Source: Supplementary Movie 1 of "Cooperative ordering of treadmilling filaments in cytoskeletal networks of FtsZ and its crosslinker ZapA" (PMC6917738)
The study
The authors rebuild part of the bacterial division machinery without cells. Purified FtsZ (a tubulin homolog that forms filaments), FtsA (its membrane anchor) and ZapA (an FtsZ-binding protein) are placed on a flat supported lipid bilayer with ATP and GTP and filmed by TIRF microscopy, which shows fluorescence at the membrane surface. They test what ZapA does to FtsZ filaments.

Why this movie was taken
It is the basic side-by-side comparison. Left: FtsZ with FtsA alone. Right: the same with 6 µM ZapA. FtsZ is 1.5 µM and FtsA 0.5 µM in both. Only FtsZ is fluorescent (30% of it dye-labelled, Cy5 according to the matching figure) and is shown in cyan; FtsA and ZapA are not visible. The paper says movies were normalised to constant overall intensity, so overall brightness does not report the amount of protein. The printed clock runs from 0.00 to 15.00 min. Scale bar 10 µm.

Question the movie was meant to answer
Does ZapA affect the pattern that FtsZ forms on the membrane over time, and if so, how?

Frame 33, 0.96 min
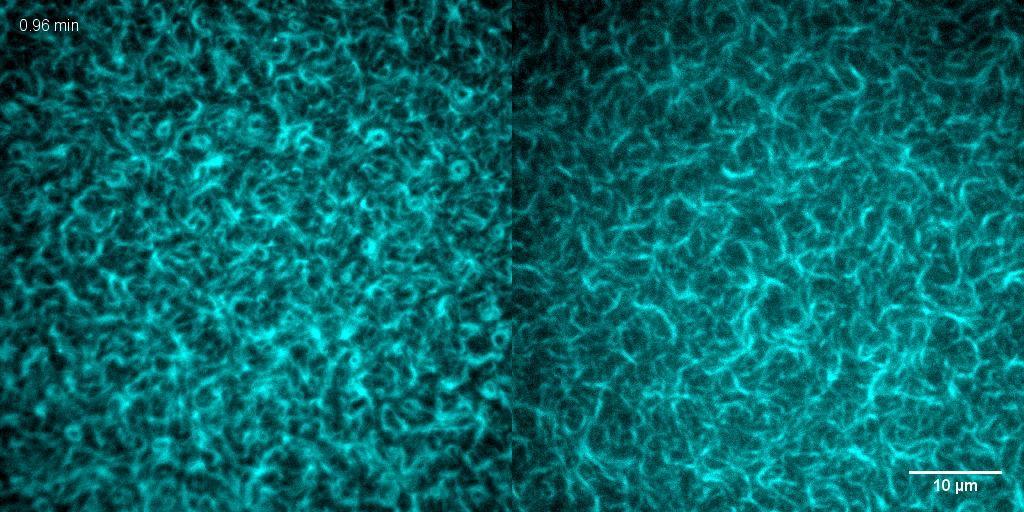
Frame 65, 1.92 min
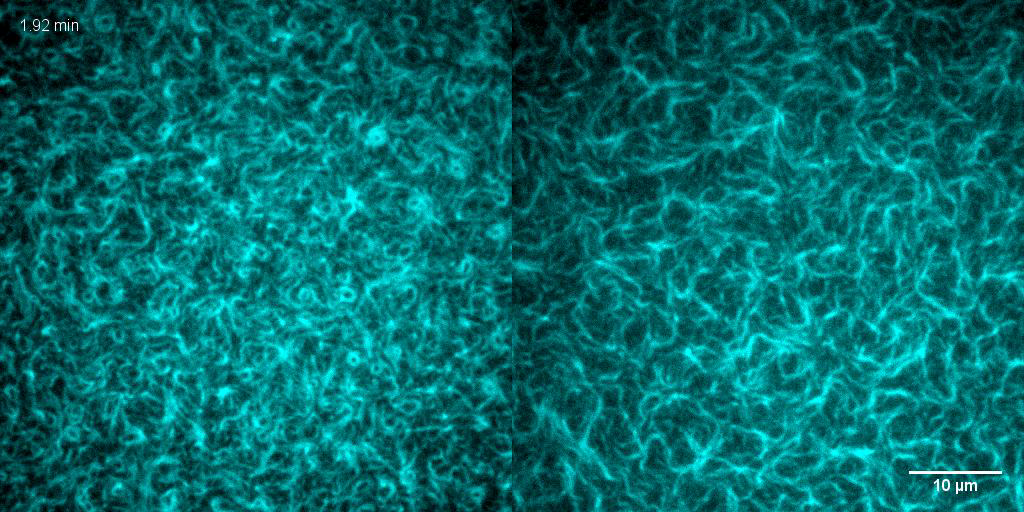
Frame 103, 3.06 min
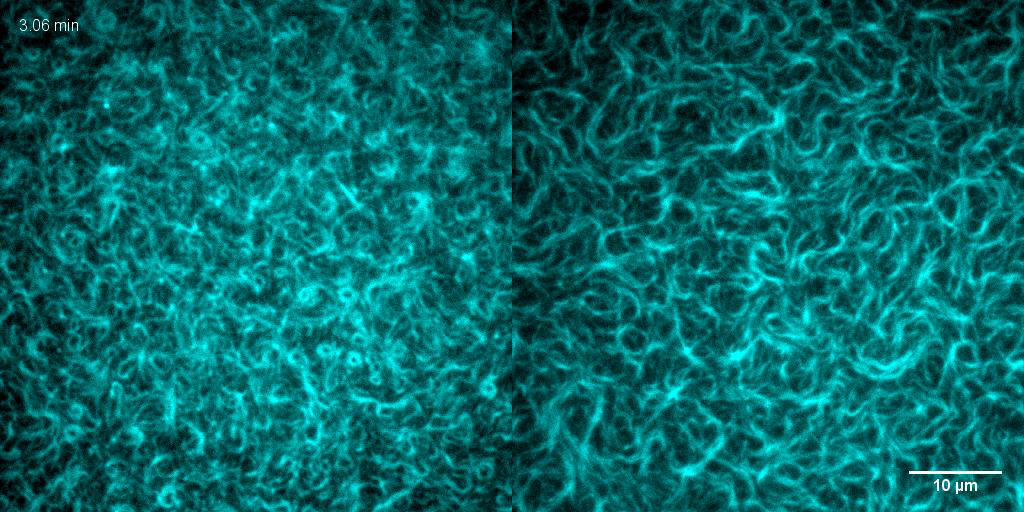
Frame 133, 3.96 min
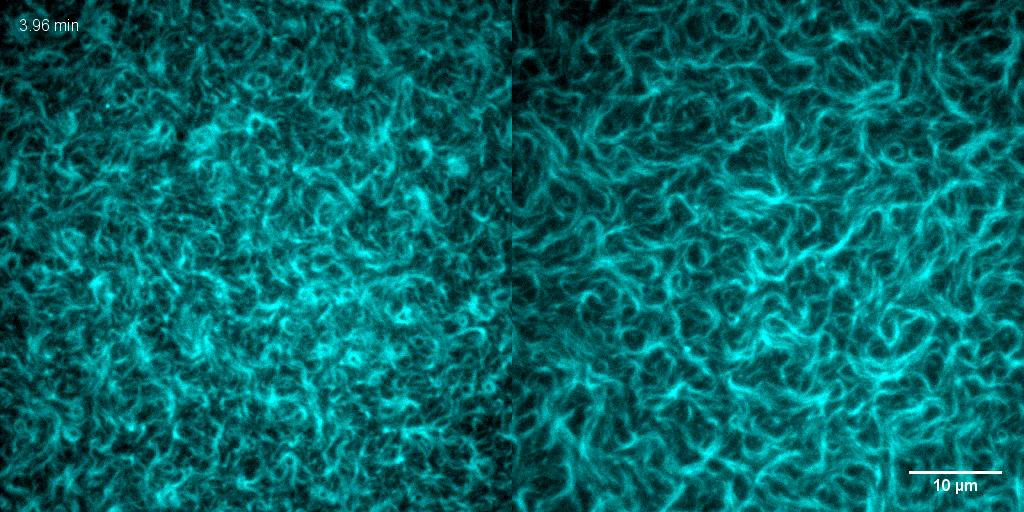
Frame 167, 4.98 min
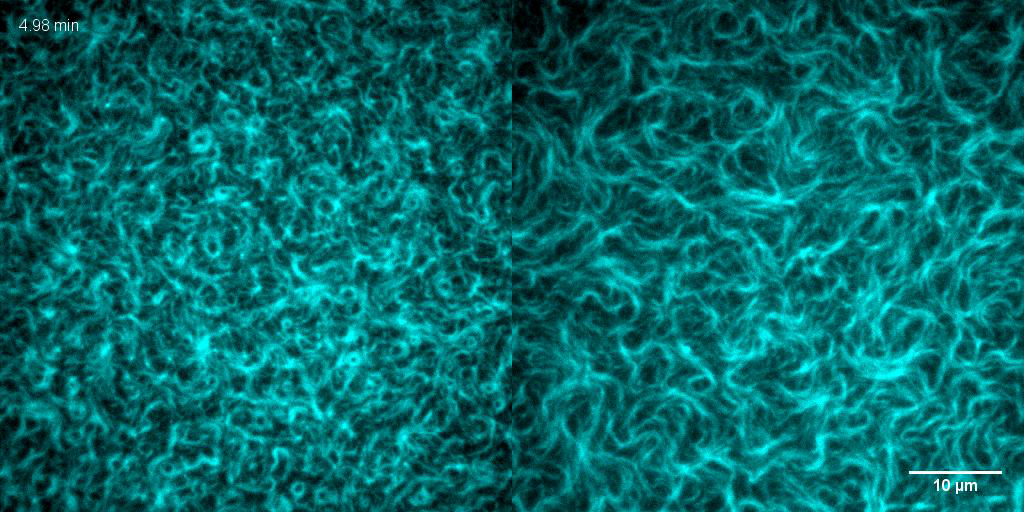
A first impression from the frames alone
One small FtsZ ring outlives the surrounding pattern many times over on the same spot. Seen: a ring with an open centre stays on one spot from about half a minute to about 12.4 min, with a brief ambiguous stretch near 8.1 min. The surrounding tangle loses half its self-correlation in under a minute. A ring-like outline may be there again in a few late frames (about 13.7 and 14.5 min), but I am not sure of it. Known: FtsZ treadmills and is intrinsically curved, so a ring can persist while its subunits are replaced. Inference: most curved strands nearby do not do this, so either a closed track recruits its own replacements (a self-templating ring) or a local membrane feature or FtsA patch keeps reseeding it. A templated ring would mean positional memory without any crosslinker.

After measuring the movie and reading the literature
A small FtsZ ring persists about 12 minutes
In a cell-free mix of two bacterial division proteins, a ring about 1 µm wide stays on one spot for about 12 minutes while most of the pattern around it changes within a minute; it is one of five such long-lived tracks in this one field, and it behaves like the rotating rings already known for this protein.

What cannot be tested here comes first: lipid and FtsA were not imaged and this ring was not bleached, so its cause is open.

FtsZ with FtsA alone forms a network that forgets itself fast: half of its local self-correlation is lost in about 0.7 min. The first reader noticed one small ring that does not. It is real. At x~354, y~360 an open-centred ring about 1 µm wide forms within the first minute and stays until about 12.4 min. It scores as a closed ring in 78% of samples, more than 99.9% of grid sites, with one unbroken run of 6.6 min; the full span needs short gaps, and a brief opening near 8-9 min is possible. Spatially scrambled detections give no track of 2 min.

It is not unique: 5 tracks in this one field last at least 10 min, or 2 at a stricter threshold, and not all are clean circles throughout. Ordinary patch correlation does not single out the target. Movie 2, only 3 min long, has 11 tracks of at least 2.5 min; no other opened movie can test 12 min.

Is it a fixed object? Over its lifetime its rim moves directionally, more than any of 70 random sites at a lag of 3 frames. All 10 tracks of at least 8 min share that direction, and 9 of 10 exceed the random 2.5th percentile. Against this, at a lag of 5 frames only 5 of 10 do, the target's first half alone is not decisive, and speeds depend on the lag. With a published FtsZ recovery half-time of 7.6 s, a treadmilling vortex is the best reading; that subunits of this very ring were replaced is inferred.

Self-templating is untested. A pinning feature is not excluded: the ring is fixed to 0.1-0.2 µm. But its site is ordinary before and after the ring (45th and 69th percentile), as are most other ring sites, which argues weakly against a strong permanent seed. A separate long-lived class was not established.

The source paper calls rings transient, yet Fig. 3a shows one in the same box from 15 to 25 min, and Figs 4b and 5a show treadmilling around a ring. Later work from the same lab reports rotating rings lasting around 5-6 min at these FtsZ concentrations. What remains new is only the long end: a few rings of 10 min or more, perhaps already within that paper's unseen lifetime distribution.

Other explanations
1. Membrane defect or FtsA patch that reseeds the ring: about 10% as main cause; a modest pinning aid is not excluded. For: fixed to 0.1-0.2 µm. Against: the site is ordinary before the ring (45th percentile of grid) and after it (69th); other long tracks' sites are also mostly ordinary before and after (20th-89th percentile, 8 intervals). This speaks against a strong permanent seed but is a weak test, with only 4 samples before the target. 
2. Immobile aggregate or camera artefact: about 1%. Against: open centre, appears and goes, rim movement, moves with the field drift. 
3. Unrelated rings passing by chance: about 2%. Against: nulls in checks. A break and re-closure on the spot near 8-9 min remains possible. 
4. Separate long-lived class: not established. One exponential from 1-5 min fails (0.16 expected, 8 observed >=8 min), but short tracks include chance strand crossings; from 3 min on, score 0.8 gives 1.3 expected and 5 observed >=10 min, score 1.0 gives 0.9 and 2.

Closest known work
PMC10709145 (opened in part), nearest: same lab, FtsZ/FtsA on bilayers; at 1.25 and 1.50 µM FtsZ, chiral rotating rings 'persisted for around 5-6 min', path diameter 1.16 µm at lower FtsZ, monomer lifetime about 7 s, ring lifetimes measured. Left as new: only that a few rings in this older movie last 10 to >=14 min; its lifetime distribution (Extended Data Fig. 4) was not visible to me and may include this. 
PMC5979038 (opened in part): FtsZ-YFP-mts without FtsA; locally stable vortices 0.94-0.98 µm wide, 34 nm/s, quasi-steady rotation. Different anchor. 
PMC6016244 (opened in part): ZipA-anchored vortices; no lifetime found in the passages read. 
PMC7320174 (not opened): vortices of FtsZ-YFP-mts variants.

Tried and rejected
First ring-score script timed out. Time-shuffled null rejected because it preserves static rings; replaced by independent spatial offsets. Plain patch correlation does not single out the target. The ZapA field cannot serve as a negative control for the detector: long-lived loops score there too. Rotation in the target's first half alone is not decisive. A distinct lifetime class depends on threshold. On-screen counter-clockwise sense was not compared with the published clockwise sense because image flips are unknown.

